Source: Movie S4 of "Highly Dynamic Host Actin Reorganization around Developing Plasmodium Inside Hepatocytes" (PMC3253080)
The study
The authors infect human hepatoma cells (Huh7) with sporozoites of the rodent malaria parasite Plasmodium berghei and film living cells while the parasite develops inside a parasitophorous vacuole. They ask how the host cell's cytoskeleton, actin and microtubules, is organised during this development.

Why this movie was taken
It is one of the live recordings of host actin in infected cells. The Huh7 line stably expresses mCherry::β-actin, which labels the host cell's actin; the parasite expresses GFP. No drug or knockdown is mentioned for this movie. Left panel: merge, with host mCherry::β-actin in red and the GFP parasite in green. Right panel: the mCherry::β-actin channel alone, in grey, same field. Widefield fluorescence, 63× objective, one image every 20 s. The printed clock gives hours post infection (h p.i.), from 10.85 to 11.40 h, about 33 min; consecutive frames can show the same time because the clock is rounded. Scale bar 10 µm.

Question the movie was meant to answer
What, if anything, does the host cell's actin do over time near the parasite compared with elsewhere in the cell, and does the parasite change position or shape?

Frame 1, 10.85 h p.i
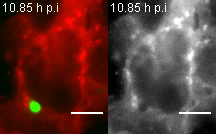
A Huh7 hepatoma cell is hosting a *P. berghei* liver-stage parasite about 11 h after sporozoite entry. In this infection the sporozoite is known to enclose itself in a parasitophorous vacuole, lose its elongated, motile form and round up into a trophozoite, well before the nuclear divisions of schizogony. This parasite fits that stage, a compact, nearly round GFP-filled body 3 to 4 µm across. It lies at the periphery of a host cell, beside a larger dark region that is probably the nucleus.

The mCherry::β-actin reports both filaments and the soluble monomer pool. Host actin is normally concentrated in the cortex and at cell–cell contacts, where filaments turn over within seconds to minutes, and that is where it is strongest here, along the lateral borders and in bright foci far from the parasite. The parasite and its vacuole exclude host actin, leaving a small dark hole in the actin channel. A bright actin patch abuts one side of that hole, but it is continuous with the cortex, so it could be ordinary border actin rather than a response to the vacuole. No closed actin shell is evident.

The movie can test whether actin near the vacuole assembles and disassembles differently from actin elsewhere, and whether the parasite is moved or deformed.

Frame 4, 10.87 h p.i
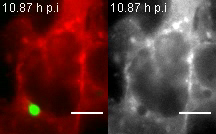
The host cell is remodelling actin along its borders while the parasite stays put within it. The GFP body sits about 1 µm from its earlier place, but the host's nuclear region and border foci shift by a similar amount in the same direction, so the cells or field moved together and this is not evidence of parasite motility. The parasite also keeps its compact, rounded shape.

Beside the vacuole, the compact actin patch has loosened into a dimmer, more granular cluster, and a small spot now lies on the opposite side of the hole. Filaments probably disassembled in one place and assembled in another, as cortical networks can within a minute. However, the left border also dims and the right-hand contact sharpens, so part of this may be a focus change. There is still no closed actin shell, and nothing yet separates actin behaviour at the vacuole from ordinary cortical turnover.

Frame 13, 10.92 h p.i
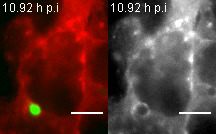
The host cell extends an arc of actin from the patch along the side of the vacuole facing the nucleus, making the first near-complete ring of the recording. For the first minute or so mCherry::β-actin stays in the one-sided patch and the small spot on the far side of the hole. From about 10.89–10.90 h a thin bright limb then grows out of the patch along the nuclear flank, and by 10.92 h it meets the far spot, so about three-quarters of the vacuole is lined. The outer flank, away from the nucleus, stays no brighter than the cytoplasm, so this is a horseshoe and not a closed shell.

The arc took one to two minutes to advance. Filaments probably polymerised progressively along the vacuole surface from an active site beside the patch. Actin of this kind could be nucleated by Arp2/3 or formins, but the movie does not identify the machinery. A focus change would brighten the rim everywhere at once, so it explains a growing limb poorly.

The parasite remains compact and in place beside the nuclear region, so the arc has not visibly pushed or deformed it.

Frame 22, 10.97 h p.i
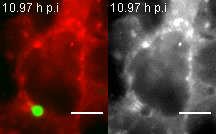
The host cell moves the actin arc on around the vacuole and then lets it fade. By 10.93–10.94 h the bright segment has left the nuclear flank for the far side, opposite the patch, and within another 20–40 s it is a fainter rim reaching the outer flank. It is nearly gone by about 10.95 h. The arc has thus run nuclear flank, far side, outer flank, with assembly ahead and loss behind. This looks like a wave of polymerisation travelling along the vacuole membrane more than a shell built and dismantled as a unit. Actin moving in waves around phagosomes, in flashes of 1–2 minutes, is known from macrophages (PMC2920849).

The actin patch between the left border and the vacuole persists, broad and streaked. The parasite ends about 1 µm farther from it, whereas host landmarks stayed put or shifted slightly the opposite way. This is the first displacement relative to the host cell. Actin growth in the patch could have pushed the vacuole, but flow or tilting of the host cytoplasm is also possible.

Elsewhere, a compact actin spot appears inside the upper contact within 20 s, perhaps detached from a border focus, and then stays nearly still. The right border's foci dim but largely hold their positions, a slower change than at the vacuole.

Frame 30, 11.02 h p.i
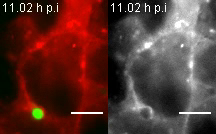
The host cell sends a second actin arc around the vacuole, this time in the opposite sense. For much of the interval a thin, fairly even rim encircles the hole, clearest around 10.99–11.00 h. A brighter segment then forms where the outer flank meets the far side, is seen at the far side about 20 s later, and by 11.02 h is a thick crescent over the far side and nuclear flank. The outer flank has dimmed again, so the result is a horseshoe and not a closed ring.

The arc covered roughly a third of the circumference in under a minute. Because the bright segment began away from the patch, simple spreading from the patch is unlikely, and filament assembly at the vacuole surface itself is more so. A focus change explains the movement poorly, since the compact spot inside the upper contact stays similarly sharp.

Meanwhile, the streaked patch narrows into a strand continuous with the left border, probably through filament bundling or turnover. On the right border, one focus brightens and slides 1–2 µm toward the parasite's end of the cell over the whole interval, perhaps carried by cortical flow, while a focus at the upper right contact fades.

The parasite stays round. Its net shift is just under 1 µm, which the host does not clearly share, but its cause cannot be told.

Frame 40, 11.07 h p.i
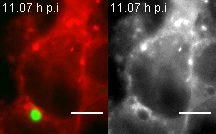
The host cell now drives the actin arc back round the vacuole in the first direction. From the far side and nuclear flank at 11.02 h, the bright segment passes the far side, lines the outer flank by about 11.03 h and merges with the patch by 11.04 h. It covers more than half the circumference in about a minute, at very roughly 6 µm/min. As it passes, the vacuole is for a moment ringed almost completely. Assembly ahead of the arc and disassembly behind it fit best, so a ring is one moment of a sweep. From about 11.06 h a new thick arc extends from the patch over the nuclear flank to the far side, where it remains at the end.

The strand that joined this patch to the left border breaks up, leaving a gap, while the patch itself grows. The patch can therefore be sustained locally.

The parasite rocks as the arcs pass. It moves about 1 µm away from the patch while the arc crosses to the patch side, then about 1 µm back while the new arc builds over the nuclear flank and far side. Actin may be pressing on the vacuole from whichever side it occupies, although host movement contributes to these small shifts. The parasite stays compact. The main right-border focus and the compact upper spot persist throughout, so actin turns over faster around the vacuole than at these sites.

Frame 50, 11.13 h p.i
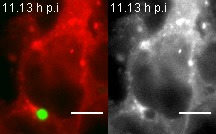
The host cell is displacing the parasite's vacuole, with actin concentrated behind it. The GFP body barely moves for about the first minute, then shifts roughly 2 µm along the nuclear edge, away from the left border, at close to 1 µm/min. The compact upper spot and main right-border focus hold nearly still, so this is the clearest movement relative to the host so far.

The arc on the nuclear side thins as the neighbouring actin draws into a wedge pointing from the left border to the vacuole, brightest at its trailing side. No closed shell forms. Polymerisation there could be pushing the vacuole, and the earlier shift was also away from this patch. The actin may instead be dragged behind it, while cytoplasmic flow or microtubule motors move the vacuole.

The parasite stays round, as expected for a passively carried vacuole. The upper-left border focus broadens near the end without any obvious link to the parasite.

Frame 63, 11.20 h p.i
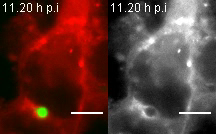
The host cell sends two actin arcs around the vacuole within these four minutes, both in the same sense. In the first, at about 11.15–11.18 h, a thin arc over the nuclear flank and far side moves to the outer flank, nearly ringing the vacuole on the way, and then joins the wedge. In the second, from about 11.18 h, the bright segment goes from the nuclear flank to the far side, the outer flank and the wedge side in successive 20 s steps, so that by 11.20 h the outer flank and wedge side are brightest. About two-thirds of the circumference is covered in a minute. The order of places supports a travelling wave of filament assembly and loss at the vacuole surface, though 20 s sampling leaves its details open. The left border softens, but the upper spot stays sharp, so focus alone is an unlikely cause.

The parasite stays round and ends about 0.6 µm nearer the nucleus, having shifted that way each time the arc lay on the outer flank. Slight pushing by the arc would explain this. Its earlier run away from the wedge has stopped although the wedge remains, so the wedge alone does not guarantee propulsion.

The upper-left border focus repeatedly compacts and stretches along the membrane within a minute or two. Rapid actin remodelling is therefore not unique to the vacuole, but circling arcs have been seen only there.

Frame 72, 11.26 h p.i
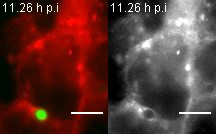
The host cell clears most of the actin that the last arc left around the vacuole within about 20 s, then lines the membrane again more slowly. The actin first falls back to a bright patch on the wedge side. Within about a minute a thin, faint rim is visible around much of the hole, and at about 11.23 h the outer flank brightens into a band joined to the wedge. From about 11.25 h a second arc grows out of the wedge along the nuclear flank. Together with a bright segment remaining on the outer flank, it makes a thin, nearly complete ring at 11.25–11.26 h. Unlike the preceding sweeps, this ring comes from two segments on opposite sides of the vacuole. Filaments probably assemble at more than one site on its surface, and the pace varies from cycle to cycle. The wedge meanwhile becomes granular, keeping a bright spot against the vacuole.

The round parasite moves no more than host landmarks do, so this cycle occurs without visible propulsion or deformation.

Elsewhere, the main right-border focus slides about 1 µm toward the parasite's end of the cell in the first minute or so, then stalls, perhaps carried by cortical flow. The upper-left focus condenses from a band into a thicker clump, again without forming a ring.

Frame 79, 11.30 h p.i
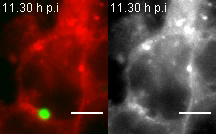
The host cell takes down the ring and gathers actin along the outer flank of the vacuole, away from the nucleus. The arc on the nuclear flank fades within about 40 s, the segment on the outer flank fades more slowly, and by about 11.28 h little rim is left. Actin then returns on the outer flank only, first as a broad band joined to the wedge, and in the last 20 s or so as a sharp streak running past the vacuole. The nuclear flank stays bare. This is probably filament disassembly around the rim followed by new assembly or bundling on one side.

The round parasite ends about 1 µm farther from the wedge, but the right-border focus shifts by over half as much in the same direction, so clear propulsion is not shown.

The compact upper spot, sharp for nearly 20 minutes, fades within 20–40 s. It may have disassembled or left the focal plane, since the left border sharpens about then; focus may therefore contribute to the ring's fading. A focus at the upper right contact grows steadily, without forming a ring.

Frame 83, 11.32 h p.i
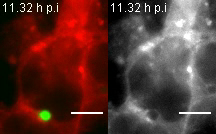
The host cell withdraws the far end of the actin strand from the vacuole's outer flank and leaves a thin, faint rim around much of the parasite. Over about 80 s, the strand's far end fades first, while the patch between the left border and the vacuole persists, with a bright spot against the hole. Filaments probably disassembled along the flank while a little actin was retained or added at the vacuole surface. The rim is much weaker than the earlier bright arcs and does not travel, so I would not count it as another sweep. Small dark holes, probably vesicles, also become clearer beneath the upper-left border and in the neighbouring cell, so a focus shift may have helped reveal it.

Elsewhere, the upper-left focus stretches from a clump into a band along the membrane, and the upper right contact focus spreads, then shrinks, reversing its growth. The main right-border focus barely changes.

The parasite stays round and shifts only about 0.5 µm, too little to indicate propulsion.

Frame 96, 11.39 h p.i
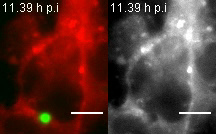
The host cell sends another actin arc around the vacuole, now from the outer flank and so opposite to most earlier sweeps. The bright spot on the outer flank slides along it in the first minute or so, reaches the far side as a thick crescent by about 11.34 h, and about 20 s later lies over the far side and nuclear flank. At that moment, 11.35 h, a thin, nearly complete ring surrounds the hole. Over the next minute it opens on the nuclear side, and by the end a broad, dimmer patch and a faint far-side streak remain. Filament assembly therefore still advances along the vacuole surface, but its direction is not fixed.

While the crescent sits on the far side, the parasite shifts about 0.7 µm toward the patch, and it moves back once the crescent has passed, as if gently pushed. After the ring opens it drifts nearly 1 µm away from the cell's upper part relative to host landmarks; slight tilting or flow could explain so small a move. It stays round.

Above the patch, a short actin projection gives way to a small granular, loop-like cluster, perhaps around a vesicle. If so, actin around a membrane compartment may not be exclusive to the parasite. The upper-left focus keeps alternating between clump and band.

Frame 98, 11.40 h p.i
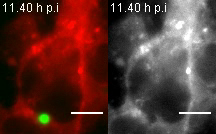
The host cell ends the recording between sweeps, with actin back in a broad patch beside the vacuole. Over these 40 s the patch dims slightly and the hole keeps only a faint, incomplete rim, so no new arc forms before imaging stops. The parasite stays round and shifts about 0.4 µm, as does the right-border focus, so it did not move within the cell.

Elsewhere, the upper-left focus loosens from a compact clump into granules, and a short actin streak sharpens inside the upper contact, either by local assembly or through a small focus change. The loop-like cluster above the patch persists, so actin around another small compartment remains possible.

Overall, crescents of actin swept around this vacuole repeatedly in 33 min, at irregular intervals and in both directions, ringing it almost completely only for moments and without visibly deforming the parasite. The parasite made one clear run, without a closed ring, and otherwise shifted slightly away from passing arcs. Travelling assembly and disassembly at the vacuole surface fit best, but whether they serve host defence or parasite development cannot be judged here.

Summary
A Huh7 cell hosts a rounded *P. berghei* liver stage, probably a trophozoite, in a vacuole beside its nucleus. Host actin sits as a lasting patch between the vacuole and the nearby cell border, and from there and from the vacuole surface crescents of mCherry::β-actin repeatedly sweep around the parasite. In most clear sweeps the bright arc passes from the flank facing the nucleus to the far side, the outer flank and back to the patch (about 10.90–10.95, 11.02–11.04, 11.15–11.18 and 11.18–11.20 h); in two it runs the other way (about 11.00–11.02 and 11.33–11.35 h). The faster sweeps cover half or more of the circumference in about a minute. The vacuole looks almost fully ringed only for moments, for example near 11.03, 11.17, 11.26 and 11.35 h. Filament assembly ahead of the arc with disassembly behind it fits best, but the nucleator is unknown.

Border foci also remodelled, though some persisted for many minutes. The parasite moved about 2 µm along the nuclear edge shortly before 11.13 h. The recording ended at 11.40 h with only the patch and a faint rim.

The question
Host actin near the parasite behaves differently from actin elsewhere: it forms recurrent, asymmetric arcs that travel around the vacuole, while border actin flickers, stretches or slides without circling anything. In another infected cell from the same study (Movie S2), actin instead appeared all round the vacuole at once, so the travelling arc is one of at least two patterns.

The parasite changes position modestly, and part of its total shift is shared with host landmarks. Its run before 11.13 h is the clearest relative movement and began as the nuclear arc drew back into the wedge behind it. Smaller shifts tended to be away from the side the arc occupied, by about 0.2 µm on average, and host landmarks showed no such tendency. This is a correlation in one cell. The parasite stays compact, with no clear deformation or growth. Widefield imaging of one cell cannot show how general this is, or the arc's shape in three dimensions.

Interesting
1. The arc travels, and its direction can reverse. On phagosomes containing *Cryptococcus*, Arp2/3-dependent actin flashes also move in waves around the phagosome and form incomplete cages (PMC2920849), so the malaria vacuole may trigger a similar excitable response. Movement around the vacuole is fairly certain; the mechanism is a guess. Faster three-dimensional imaging with a filament-specific probe, then Arp2/3 or formin inhibition, would test this.

2. The arcs may push the vacuole: small shifts away from them recur, and a wedge lay behind it during its main run, yet the wedge persisted after the run stopped. Confidence in a causal link is low to moderate. Tracking many vacuoles against host landmarks while acutely blocking actin assembly or depolymerising microtubules would test it.

3. A small loop-like actin cluster appeared near the patch by 11.39 h. It could coat an endosome or lysosome, making actin around membranes a general response. Confidence is low because focus varied. Co-imaging Rab7 or LAMP1 with a vacuole-membrane marker such as UIS4 would test it.

